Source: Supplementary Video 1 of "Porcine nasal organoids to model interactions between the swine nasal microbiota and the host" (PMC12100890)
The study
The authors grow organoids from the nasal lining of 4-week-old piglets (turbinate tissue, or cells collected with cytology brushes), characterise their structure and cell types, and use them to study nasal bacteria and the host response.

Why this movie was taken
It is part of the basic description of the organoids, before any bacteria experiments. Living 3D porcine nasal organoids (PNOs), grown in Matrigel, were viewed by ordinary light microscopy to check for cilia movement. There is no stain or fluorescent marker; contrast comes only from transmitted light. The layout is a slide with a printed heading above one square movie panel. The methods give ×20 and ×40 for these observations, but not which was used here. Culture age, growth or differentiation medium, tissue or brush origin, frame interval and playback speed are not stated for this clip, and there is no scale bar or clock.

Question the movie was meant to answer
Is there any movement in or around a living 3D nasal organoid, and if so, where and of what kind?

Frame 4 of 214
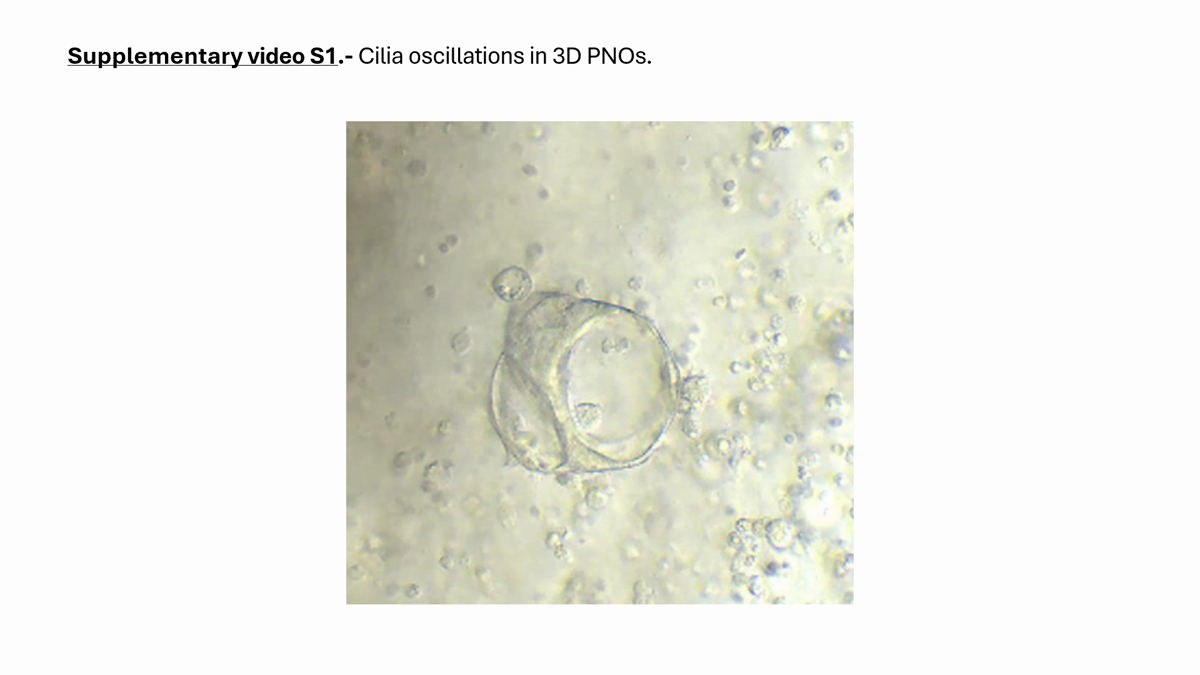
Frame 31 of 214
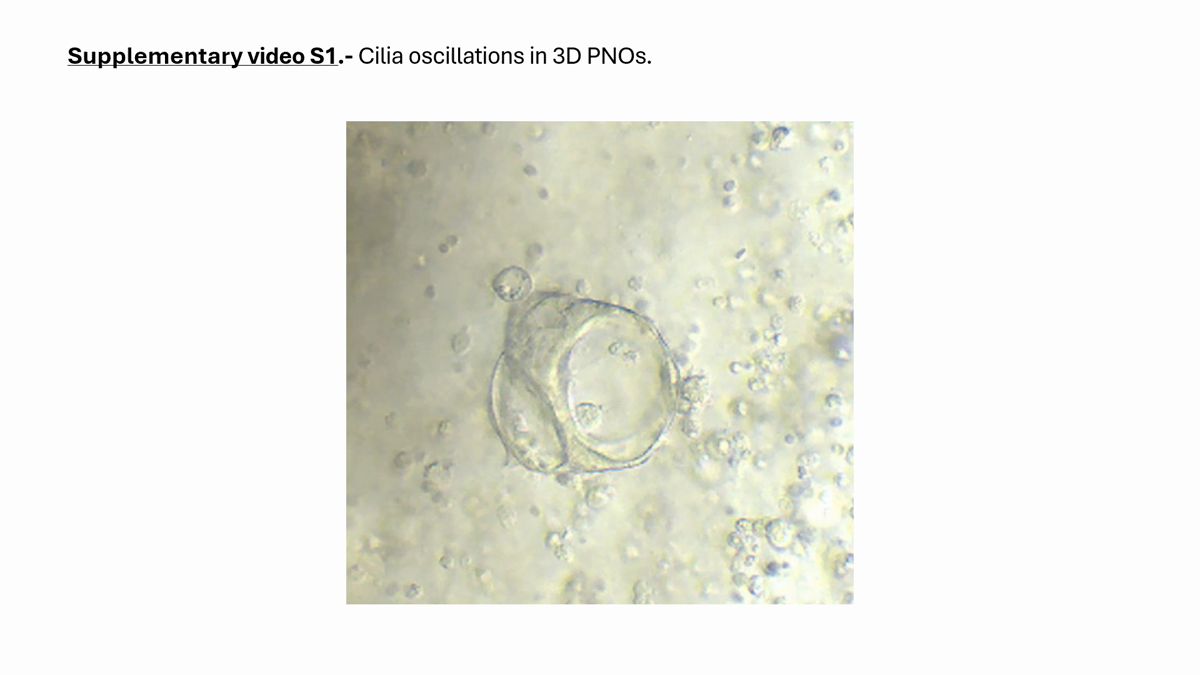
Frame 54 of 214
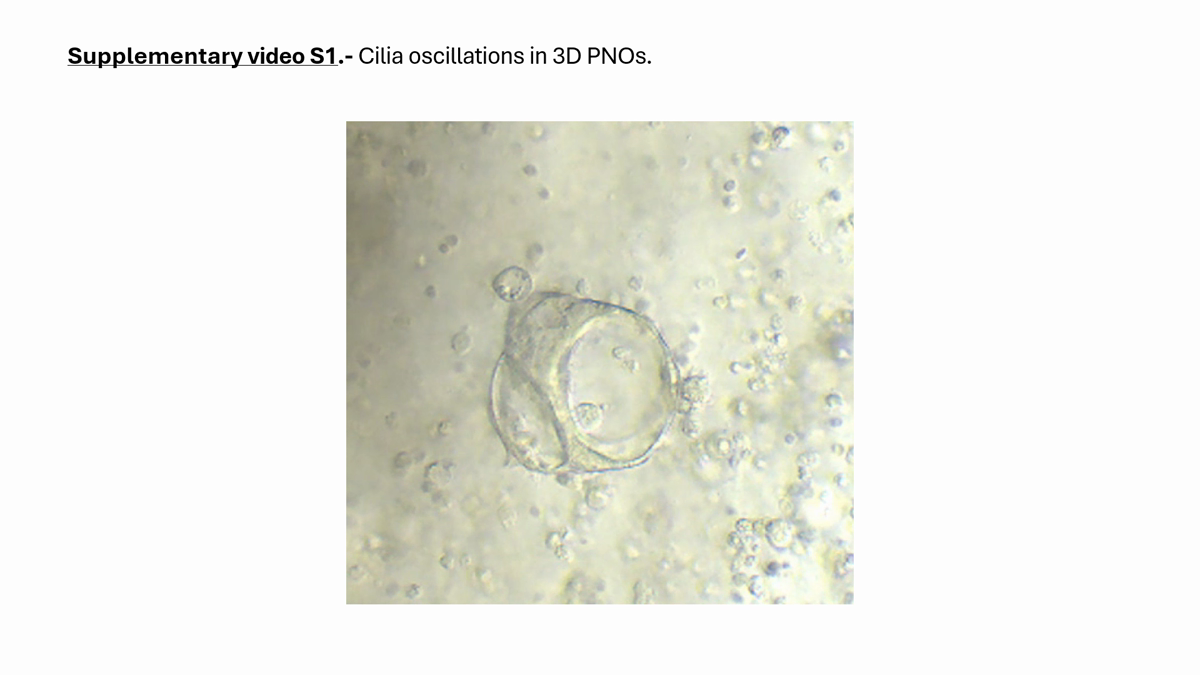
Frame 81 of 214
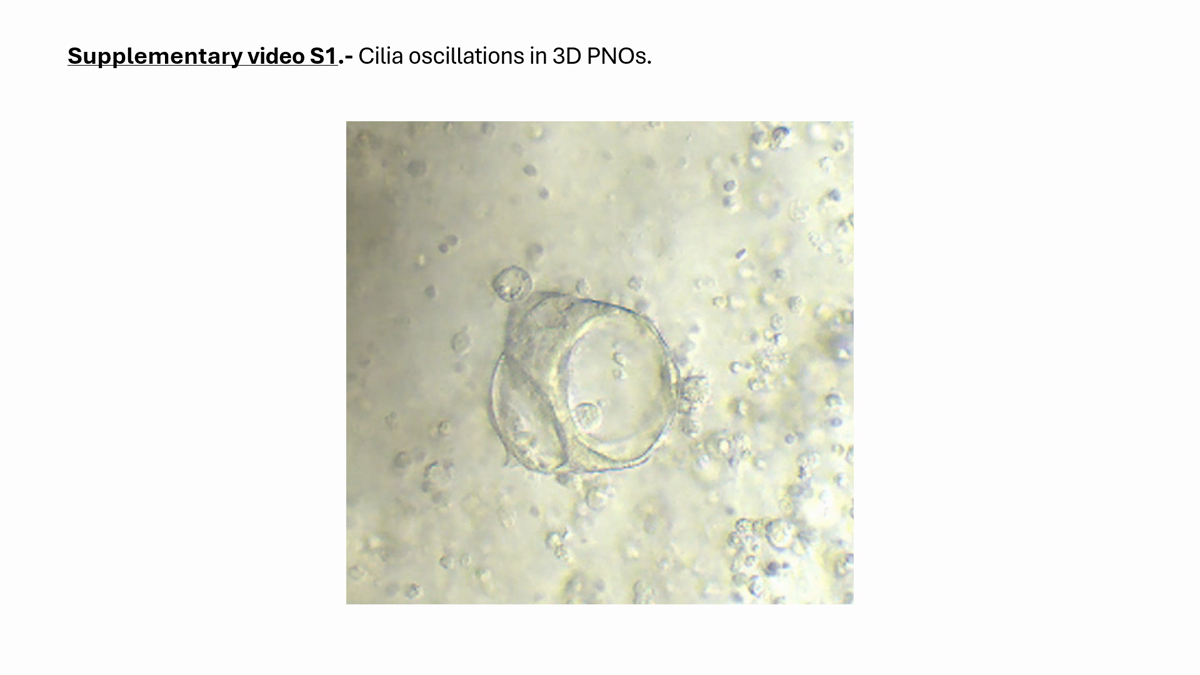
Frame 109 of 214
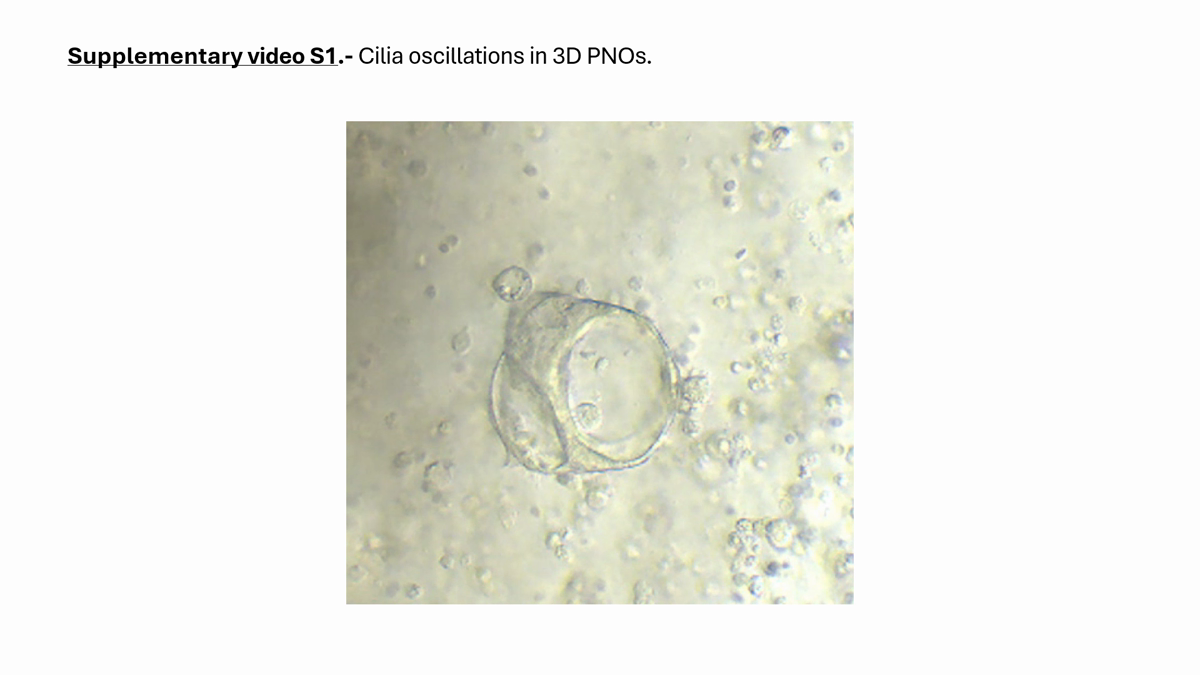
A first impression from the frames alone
Active ciliary patch is confined to the thick septal epithelium. Frames: the lining flickers at nearly every new frame on both septal faces, more than twice as strongly as the outer wall or gel. The organoid outline stays still. Knowledge: beating cilia sampled too slowly look like this, and cells flattened by lumen swelling can differ in fate and shape from columnar cells. Inference: multiciliated cells may be concentrated where the epithelium stays tall, either because stretch suppresses ciliation or because the swollen wall came from a non-ciliated patch. If so, one organoid holds ciliated and non-ciliated territories that bacteria or host-response assays would average together. Cilia out of focus or facing the viewer could be missed on the outer wall.

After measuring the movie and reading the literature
Beating cilia appear strongest in two patches
In one pig nasal organoid, strong flicker that looks like beating cilia covers about half of each face of the internal partition, while the partition's lower half is quiet and the outer wall shows at most weaker flicker, so the activity is patchy but does not simply follow where the tissue is thick.

What is missing comes first. There is one organoid, one focal plane and one clip, with no marker, arrested-cilia control or cell-height measurement. The only other movie contains the same footage: debris matched in 10 of 10 tested frames. No cause can be tested.

The clip shows a living porcine nasal organoid with two cavities and a thick partition. The first reader proposed that beating cilia are confined to this septum because tall epithelium keeps them and the swollen wall does not. The flicker is real, but both halves of that statement need narrowing.

Of 214 frames 145 are distinct and drift is at most 0.1 pixel. Against static texture of equal contrast, the upper left septal face fluctuates 3.93-fold and the right face 2.10-fold (2.07 without debris); held-out static texture stays under 1.39 at its 99.9th percentile. Strong flicker, above 2, covers 94 of 173 pixels of the right face and 53 of 122 of the left, but 0 of 235 on the right outer wall, 7 of 136 on the left and 0 of 99 on the small cyst. Left-patch flicker is nearly uncorrelated between distinct frames; static edges sit near 0.4 and debris at 0.79. The right band is less clean, at 0.22. Undersampled beating cilia are the natural inference, though no cilium or beat frequency is resolved.

Evidence against confinement: above the weaker limit of 1.39 lie 42 of 235 right-wall and 46 of 136 left-wall pixels, more than static controls. Right-wall spots behave like sharp static edges; left-wall spots do less so, leaving weak activity or scatter from the neighbouring patch possible. Wall cilia flickering below 40-50% of patch amplitude would be missed, as could cilia out of plane.

Evidence against thickness: the lower septum, its wedge and the roof are quiet, although the lower septal borders are sharply focused. Tall tissue therefore does not predict beating here. Debris circulates beside the right patch, consistent with ciliary flow but not proof.

The source paper reports beating cilia in the lumen without mapping them; its fixed organoids show FOXJ1 in only some nuclei. Human nasal-brush organoids already show patches of ciliated cells and spinning lumen contents. What remains new is one porcine example of two patches facing different cavities. Ordinary mosaic differentiation is the simplest account. High-speed focal series, then staining of the same organoid, would decide whether the wall lacks cilia.

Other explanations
1. Edge jitter, lamp flicker or compression: fits right-wall spots (lag-1 0.35, as static edges), not the patches, which lie on lower-contrast borders and exceed 2 where 0% of static profiles do. About 0.04 for the patches.
2. Moving debris: excluding debris frames leaves the right face at 2.07 and 94/173 px; tracked debris is in the other cavity from the left patch. About 0.04.
3. Wider ciliation, with part weak, out of plane or end-on: not excluded. Left-wall spots with lag-1 0.24 favour some weak activity there, or light scattered from the patch beside it. About 0.3.
4. Stretch suppresses ciliation, or tall epithelium favours it: predicts activity along the whole thick septum, but its lower half, wedge and roof are quiet. Visible septum width is not cell height. About 0.08.
5. Non-ciliated founder patch, or mosaic or incomplete differentiation: compatible; clonality and culture age unknown. Mosaic differentiation is the simplest default, but untested.

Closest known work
Nearest: PMC8647008 (opened), human nasal-brush airway organoids. Limited numbers of cells with beating cilia in healthy organoids in expansion medium; TEM 'patches of ciliated cells' in differentiated organoids from PCD patients; mucosal spin in healthy organoids. Same: patchy luminal cilia and moving lumen contents. Left as new: only a porcine example with two patches facing different cavities across one partition, n = 1.
PMC9426414 (opened): human nasal organoids with beating cilia (Video S1) beside basal, goblet and club cells; no septal map in passages read.
PMC11092836 (opened): patchiness of ciliated cells as a measured property of human and rat airway; not organoids.
PMC10296877 (opened): nasal and BAL organoids with high-speed brightfield beat measurement, the method this clip lacks.
PMC12100890 (source, opened). Searches on stretch or lumen pressure and ciliation and organoid fusion or septum gave no title matching a septum-restricted finding; a limited search.

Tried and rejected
Rejected as sole cause of the patches: drift, edge contrast and brightness, local rigid jitter (residual 6.15 and 4.85), debris, repeated frames or looping. Rejected as a general reason for quiet borders: in-plane defocus. Not recoverable: beat frequency. Rejected as a replicate: video abstract. My earlier statement that the outer wall had no detectable flicker is withdrawn. The first noise model failed on a missing library; replaced in a check.

